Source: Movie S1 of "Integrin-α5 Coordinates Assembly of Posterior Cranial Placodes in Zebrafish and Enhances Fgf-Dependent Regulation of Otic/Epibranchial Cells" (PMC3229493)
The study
The authors use time-lapse imaging of transgenic zebrafish embryos to follow cells of the developing posterior placodes (trigeminal, otic, epibranchial), and test what the extracellular matrix receptor subunit Integrin-α5 (itga5) does there, using morpholino knockdown.

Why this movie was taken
It is the control (no itga5 morpholino) for the otic/epibranchial region. Green is pax2a:GFP, which marks the otic/epibranchial domain and the midbrain-hindbrain border, plus ectopic expression in hindbrain rhombomeres 3 and 5, used as position references. Red is RFP from injected cmv:RFP plasmid, expressed mosaically so single cells can be followed; cells with both can look yellow or orange. Single panel, fluorescence (Zeiss ApoTome). The related figure has anterior up; orientation is not stated for the movie itself. It runs from 11.5 to 14.5 hours post-fertilization. Methods give one image every 3 min, but the file has 41 frames, so the frame interval is unsure. No clock or scale bar is visible in the two frames seen.

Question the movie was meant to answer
How do labelled cells in and around the pax2a:GFP domain behave over this period in a control embryo?

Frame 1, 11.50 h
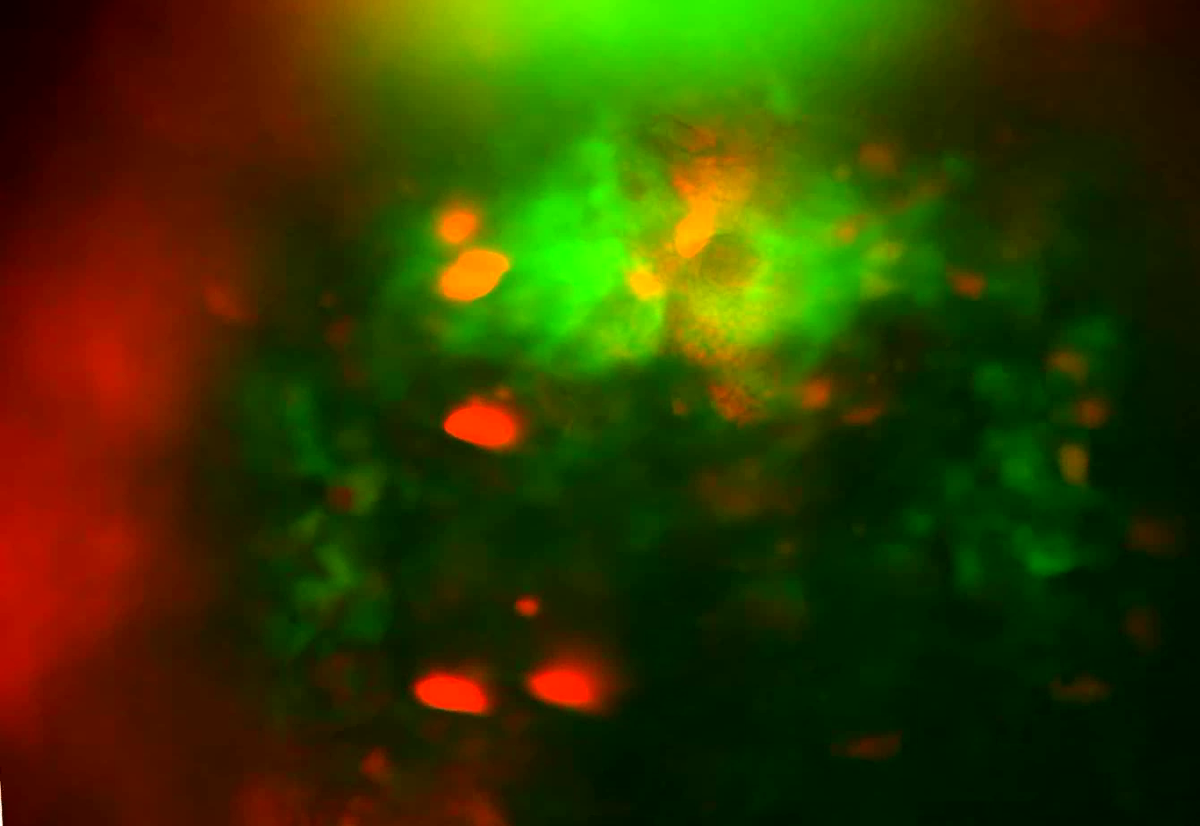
The posterior placodes arise from ectoderm beside the hindbrain: a shared Pax2a-positive domain yields the otic placode, which forms the inner ear, and the epibranchial placodes, which supply cranial sensory neurons. Other zebrafish work shows that Fgf from hindbrain and mesoderm induces this domain, with Foxi1 and Dlx3b making the ectoderm competent to respond. Cells then gather into placodes while the neural plate narrows toward the midline. Integrin-α5, paired with β1, binds fibronectin and could give these cells traction or organise their matrix. This embryo keeps its Itga5, so it sets the baseline for how they move.

At 11.5 h the otic/epibranchial domain appears specified but not yet assembled. Assuming anterior is up, pax2a:GFP is weak and patchy in two broad lateral fields, probably the left and right domains, with no compact placode in either. Much stronger GFP lies between and anterior to them, in neural tissue; I can't yet tell midbrain-hindbrain border from rhombomere 3. Mosaic RFP picks out traceable cells, including a few within or beside the lateral fields. The brightest RFP cells lie medial to or behind those fields, and lack of obvious GFP alone doesn't identify their fate. Directed migration, passive convergence and new pax2a expression can only be separated by following cells over time.

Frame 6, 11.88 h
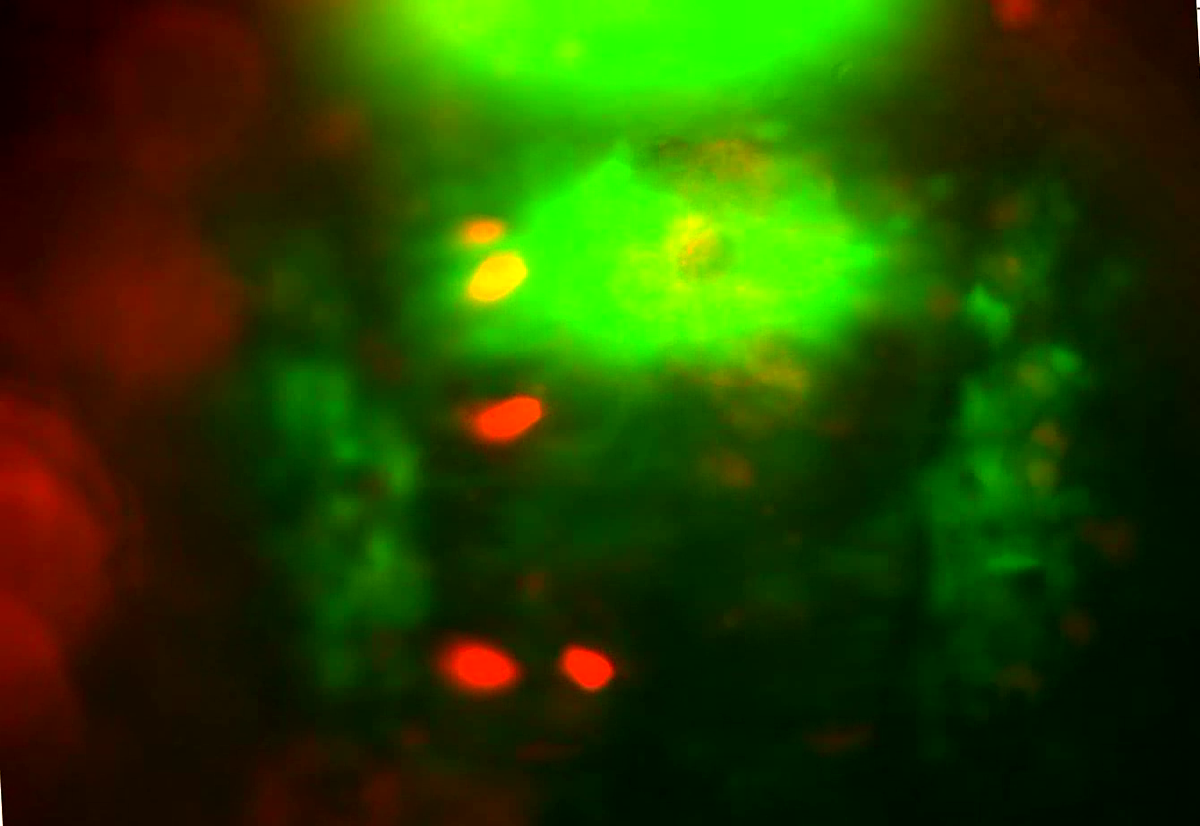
The otic/epibranchial ectoderm is now converging on the midline from both sides. RFP cells in and beside one pax2a:GFP field, and those between it and the neural midline, shift medially; labelled cells around the opposite field shift the other way, also medially. Opposite movements rule out simple drift of the embryo. Some of the farthest lateral cells cover about twice the distance of the more medial ones. An RFP cell inside one field keeps its place beside the same GFP-positive neighbours, so over these 20 minutes this patch moves mostly as a group. That could be active crawling or being carried by the narrowing neural plate, since medial cells move too.

The fields also read as more continuous longitudinal strips, probably through accumulating GFP as well as closer packing, though refocusing contributes. Midline GFP intensifies into two separated domains, most likely the midbrain-hindbrain border anteriorly and rhombomere 3 behind it; a distinct rhombomere 5 has not appeared.

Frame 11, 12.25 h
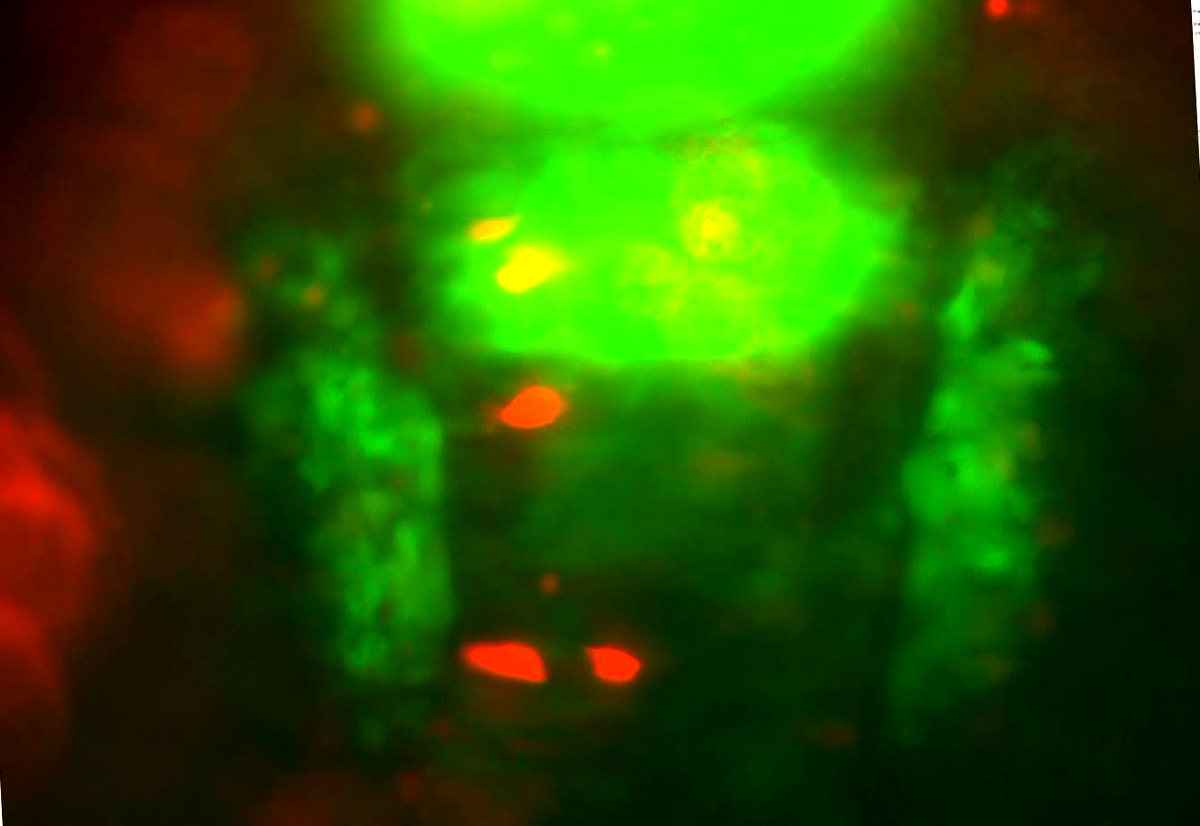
The two otic/epibranchial domains keep converging while their lateral cells catch up, so each domain packs into a narrower, denser strip. Both medial edges advance steadily toward the midline, and the bright RFP cells medial to one field advance by nearly the same amount, so the gap between them barely changes. That favours linked movement with neighbouring tissue over independent crawling at the domain's front. On the opposite side, RFP cells along the lateral margin travel up to about twice as far as the medial edge. The extra displacement could come from active migration or from a tissue-wide convergence gradient, in which cells farther from the midline move faster.

Pax2a:GFP strengthens in both strips, probably through continued reporter accumulation as well as packing, although sharper focus contributes. Rhombomere 3 also fills in around the two double-labelled cells at its edge. Behind it, faint diffuse GFP rises near the midline, but it is not yet a definable rhombomere 5.

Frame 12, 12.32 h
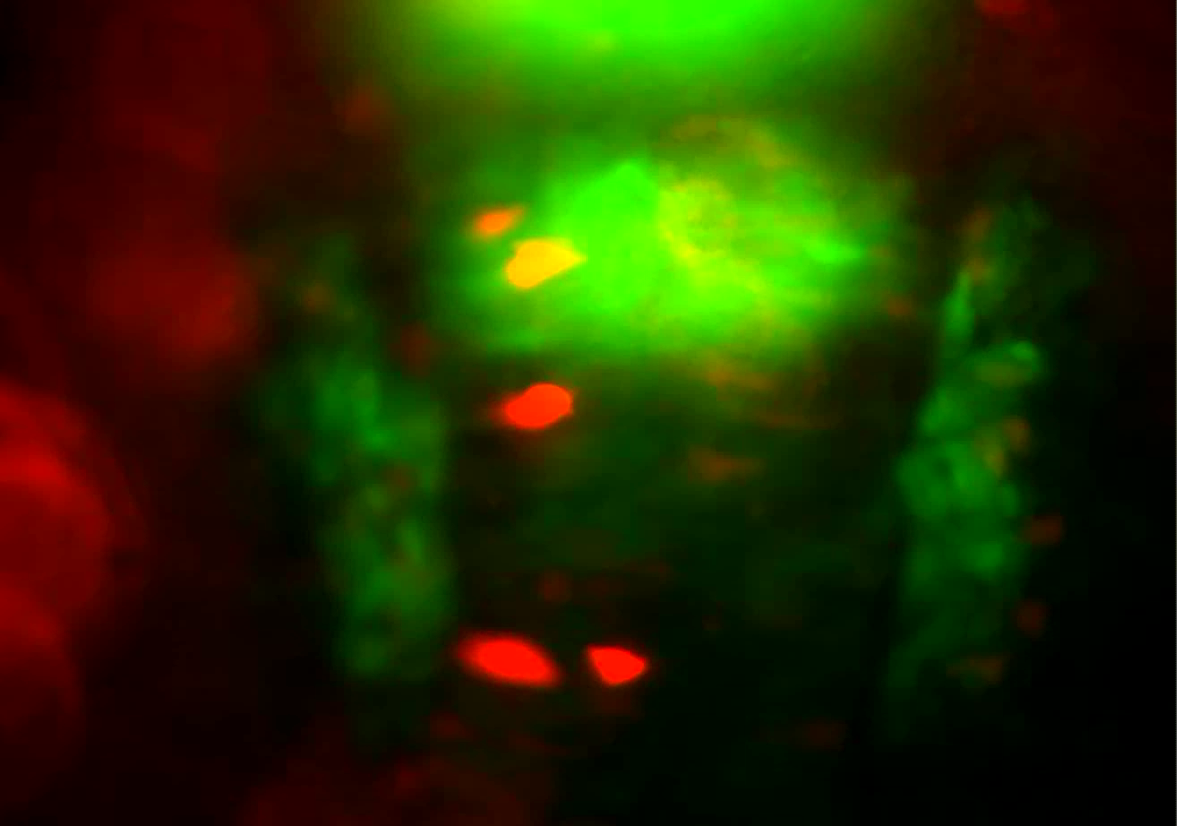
The otic/epibranchial domains converge only slightly over these four minutes, without visible rearrangement. The medial edge of the better-focused strip creeps toward the midline, while the opposite strip shows no measurable advance. Along the lateral margin of the advancing strip, RFP cells move medially about as far as its GFP-positive edge, or a little farther, while keeping their order. This still fits a cohesive sheet, although the interval is too short to separate crawling from being carried by the neural plate.

GFP drops in the midbrain-hindbrain border, rhombomere 3 and both strips at once, so this is probably an acquisition or focus change rather than loss of pax2a expression. RFP within the strip is easier to see for the same reason.

With less glare, rhombomere 3 is uneven, so its earlier "filling in" was partly saturation; the diffuse GFP behind it may likewise have been blur. One double-labelled rhombomere 3 cell shows a sharp taper toward the midline, perhaps through mediolateral elongation during neural convergence.

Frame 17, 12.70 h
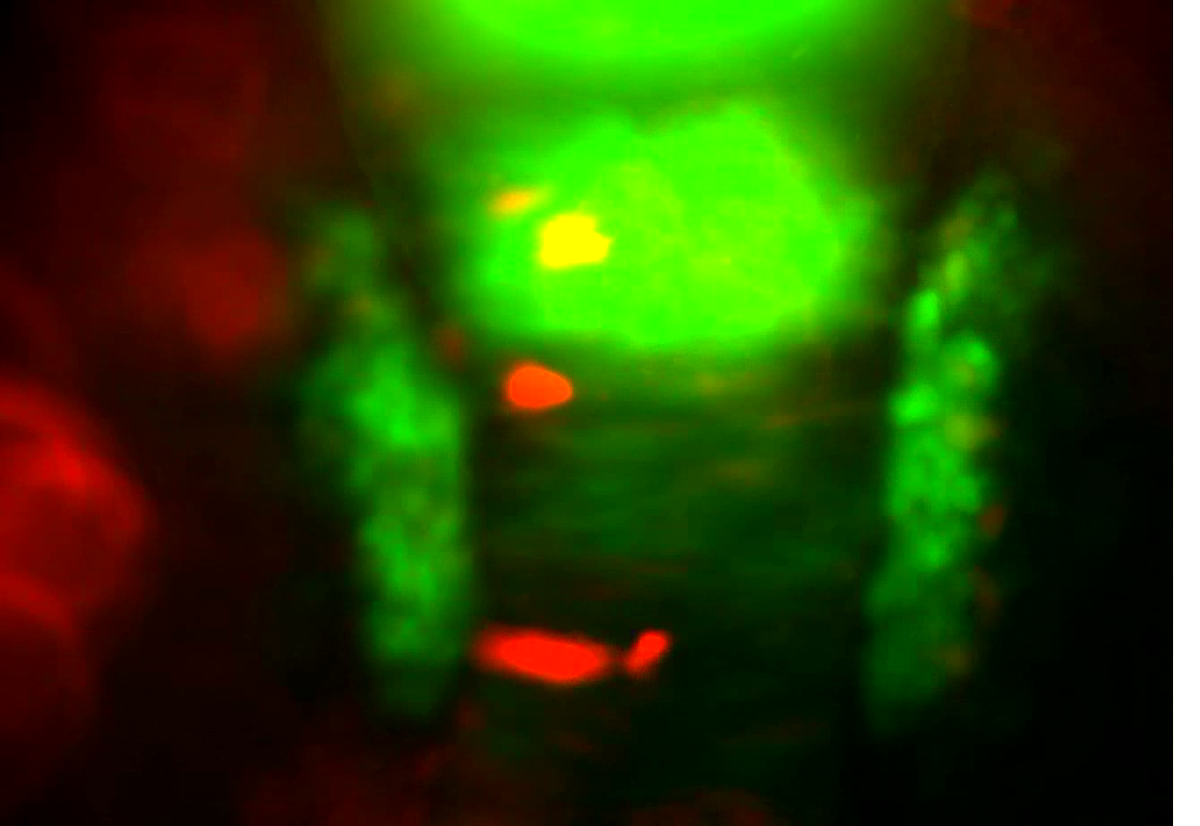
The two otic/epibranchial domains continue to converge and compact, because their lateral cells are still moving faster than their medial edges. RFP cells along the lateral margin of the better-focused strip travel roughly twice as far medially as its GFP-positive inner edge, and both strips narrow. Two neighbouring RFP cells there, which lay one behind the other, end side by side across the strip. Some local rearrangement may therefore accompany convergence, although overlap at different depths could look similar; the other marked cells keep their order.

Coupling to the adjacent hindbrain is less uniform than I inferred earlier. The RFP cell just behind rhombomere 3 makes almost no medial progress, so the strip closes on it, while the posterior pair moves medially with the strip. Active placodal movement could add to shared convergence, but cells at different depths could also differ.

The nearer cell of that pair ends stretched mediolaterally, almost reaching its shrunken-looking neighbour. This suggests cell elongation or protrusion, although the change is late and abrupt, so refocusing may contribute. The rhombomere 3 cell's earlier taper did not persist.

Pax2a:GFP rises in both strips and rhombomere 3, probably partly through reporter accumulation, but brightness also jumps at the end. Rhombomere 5 remains undefined.

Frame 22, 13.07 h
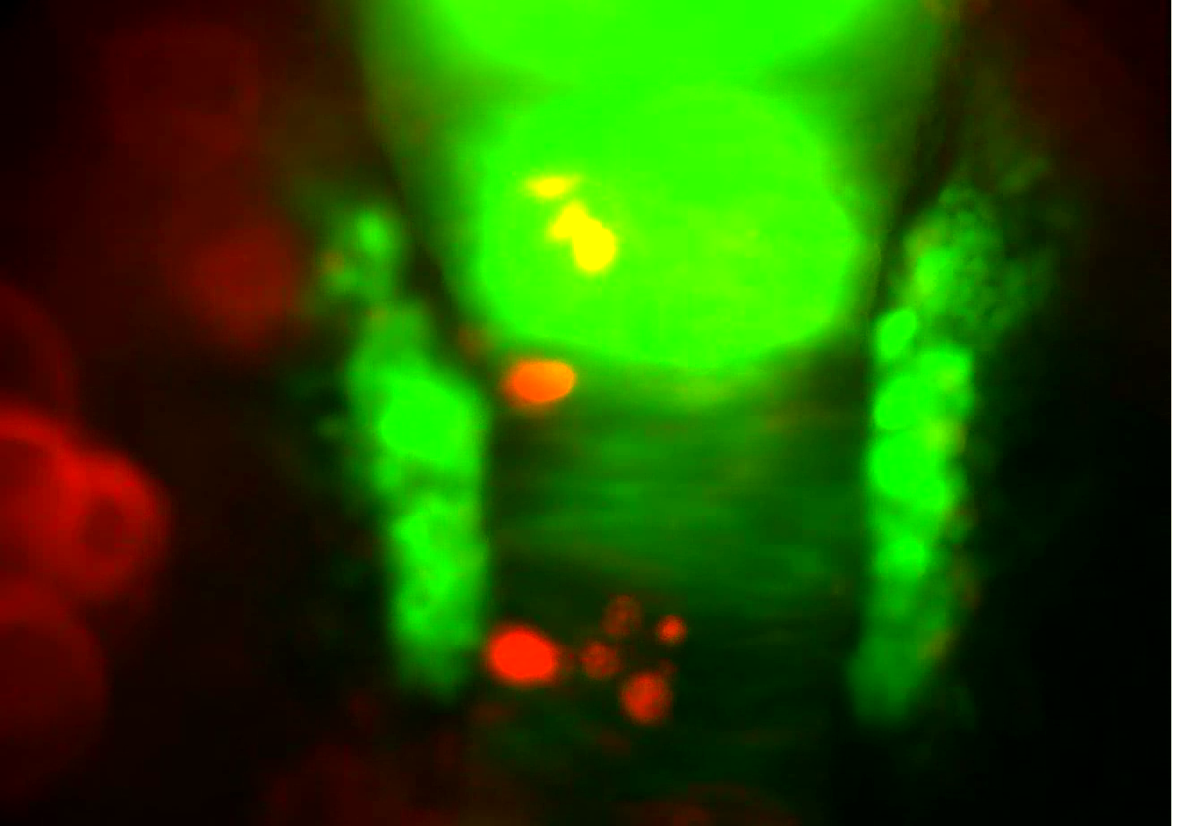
One RFP-positive cell in the hindbrain region, medial to the strip, probably dies by apoptosis. The shrunken member of the posterior pair breaks abruptly into several rounded bodies by about 12.85 h, and these persist nearby. Mitosis would not give so many unequal pieces. Scattered death occurs in normal embryos, though RFP overload or phototoxicity could contribute. Its neighbour stretches toward the fragments, then looks rounder; that last change coincides with blurring, so neither engulfment nor mitotic rounding is established.

Both otic/epibranchial domains keep converging, but narrowing slows and becomes regional. In the better-focused strip, RFP cells along the middle and posterior lateral margin still travel well ahead of the inner edge, whereas the anterior ones no longer do. In the opposite strip the two margins advance by similar amounts. The surviving posterior cell no longer keeps ahead of the strip, and the RFP cell behind rhombomere 3 again stays put, further weakening simple carriage by the hindbrain.

Pax2a:GFP rises unevenly, with bright clusters at similar levels in both strips, suggesting local reporter accumulation; the final jump is partly acquisition. A diffuse GFP band behind rhombomere 3 may be nascent rhombomere 5, but its borders remain unclear.

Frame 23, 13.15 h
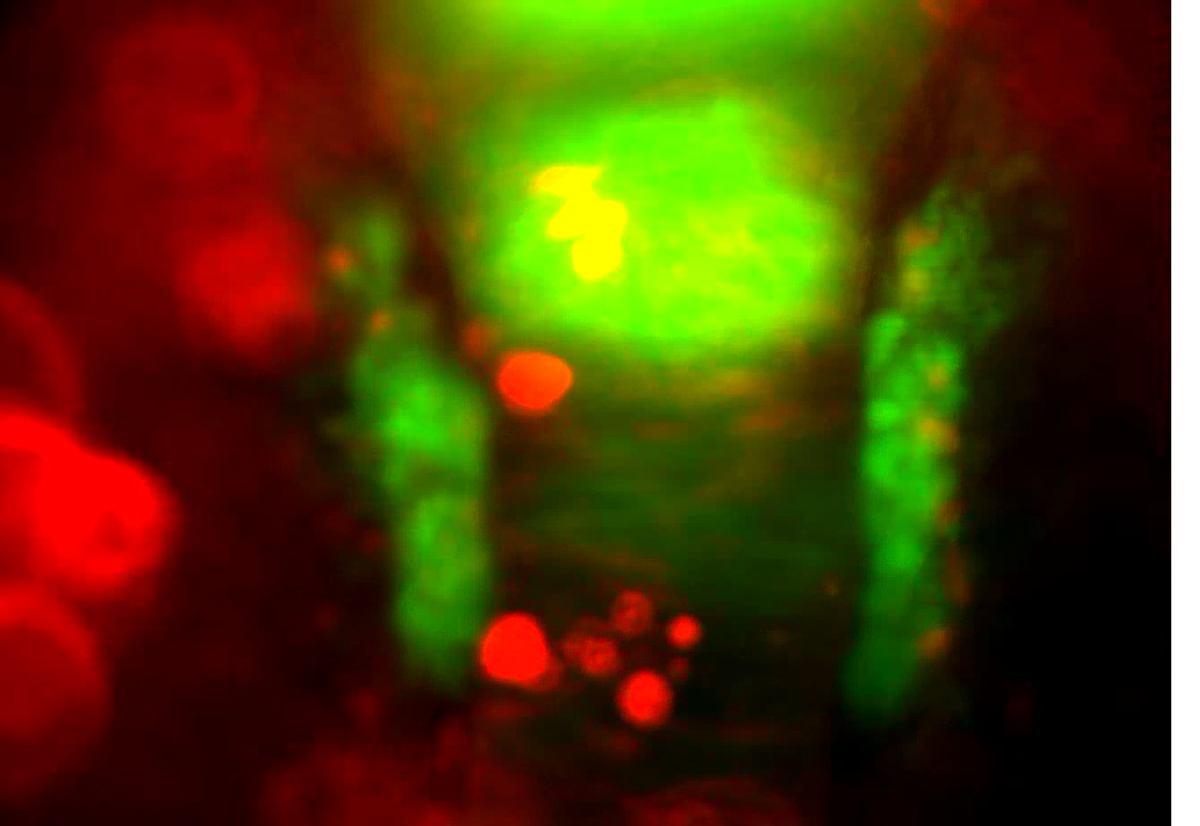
Both otic/epibranchial domains creep toward the midline over these four to five minutes without visible rearrangement. Each medial edge advances only slightly, and RFP cells along the lateral margins keep their order and move about as far or slightly farther. The RFP cell behind rhombomere 3 still does not follow and even shifts slightly toward the strip, so hindbrain and placode motion remain unequal.

The dead cell's fragments persist as separate rounded bodies, one of them slightly farther from the rest, consistent with apoptotic bodies not yet cleared. Their surviving neighbour looks larger and rounder, but the fragments also remain enlarged and soft-edged compared with 13.0 h, so blur and brighter RFP may explain its shape. Rounding for retraction or mitosis is not established, and no division or engulfment is visible.

Faint RFP streaks crossing the hindbrain suggest neural cells elongated mediolaterally, as expected during neural keel formation.

GFP falls and RFP rises nearly everywhere, an acquisition change. The strips' GFP clusters flatten, so their earlier contrast was partly saturation, and rhombomere 5 remains undefined.

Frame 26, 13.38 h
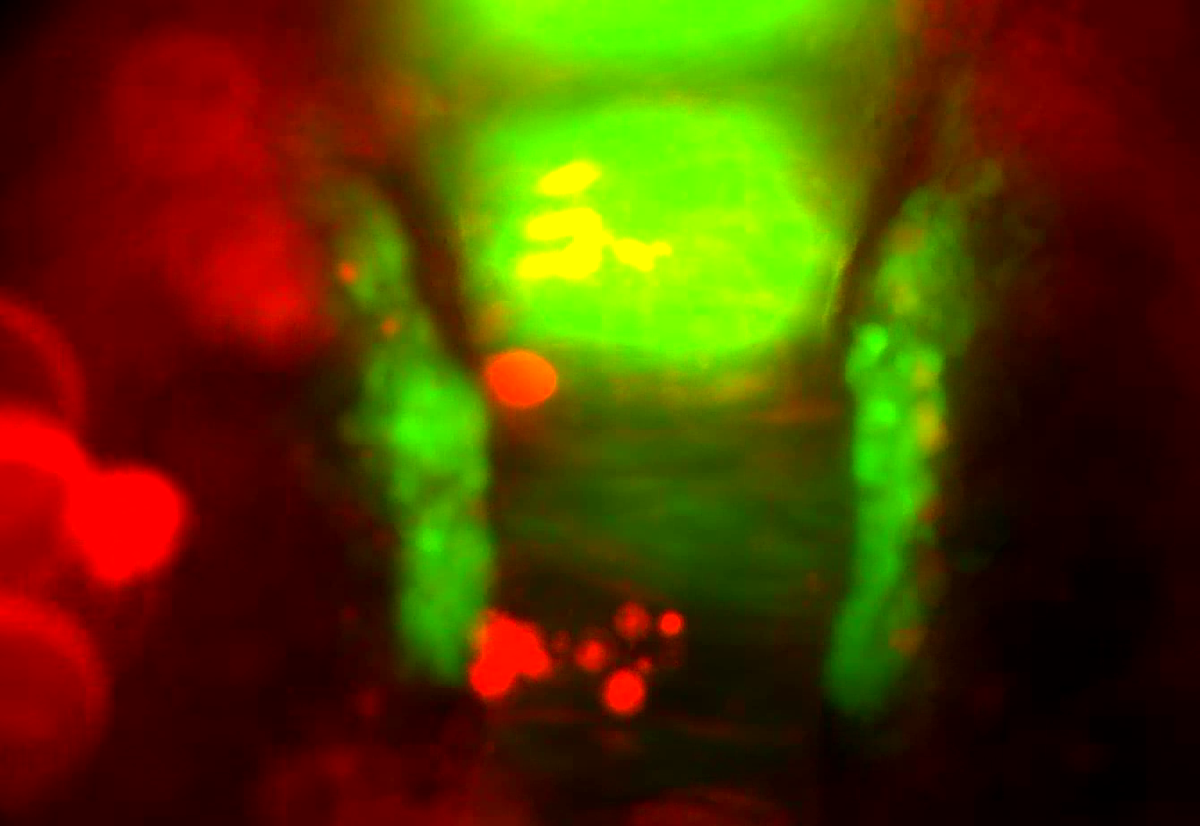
Both otic/epibranchial domains keep converging, and lateral cells again outpace the medial edge in the posterior half of the better-focused strip. RFP cells along its posterior lateral margin travel roughly one and a half times as far as the adjacent inner edge and keep their order, while anterior ones gain little. Narrowing is therefore regional, with the posterior sheet still tightening.

The RFP cell behind rhombomere 3 shifts laterally again, until it abuts the opposite strip, which itself barely advances medially. Slight drift may add to this, but the shrinking gap confirms that cell doesn't share the strip's motion.

In rhombomere 3, the double-labelled cluster resolves into several mediolaterally elongated bodies, one reaching medially. This fits neural convergence, though sharper focus contributes.

In sharper focus at 13.30 h the surviving posterior cell is oval again and the apoptotic bodies are small and crisp, so its rounding was probably mostly blur. By 13.38 h it has become lobed. Blebbing before a second death is plausible; protrusion or engulfment remains possible, and no division is evident. Rhombomere 5 remains undefined.

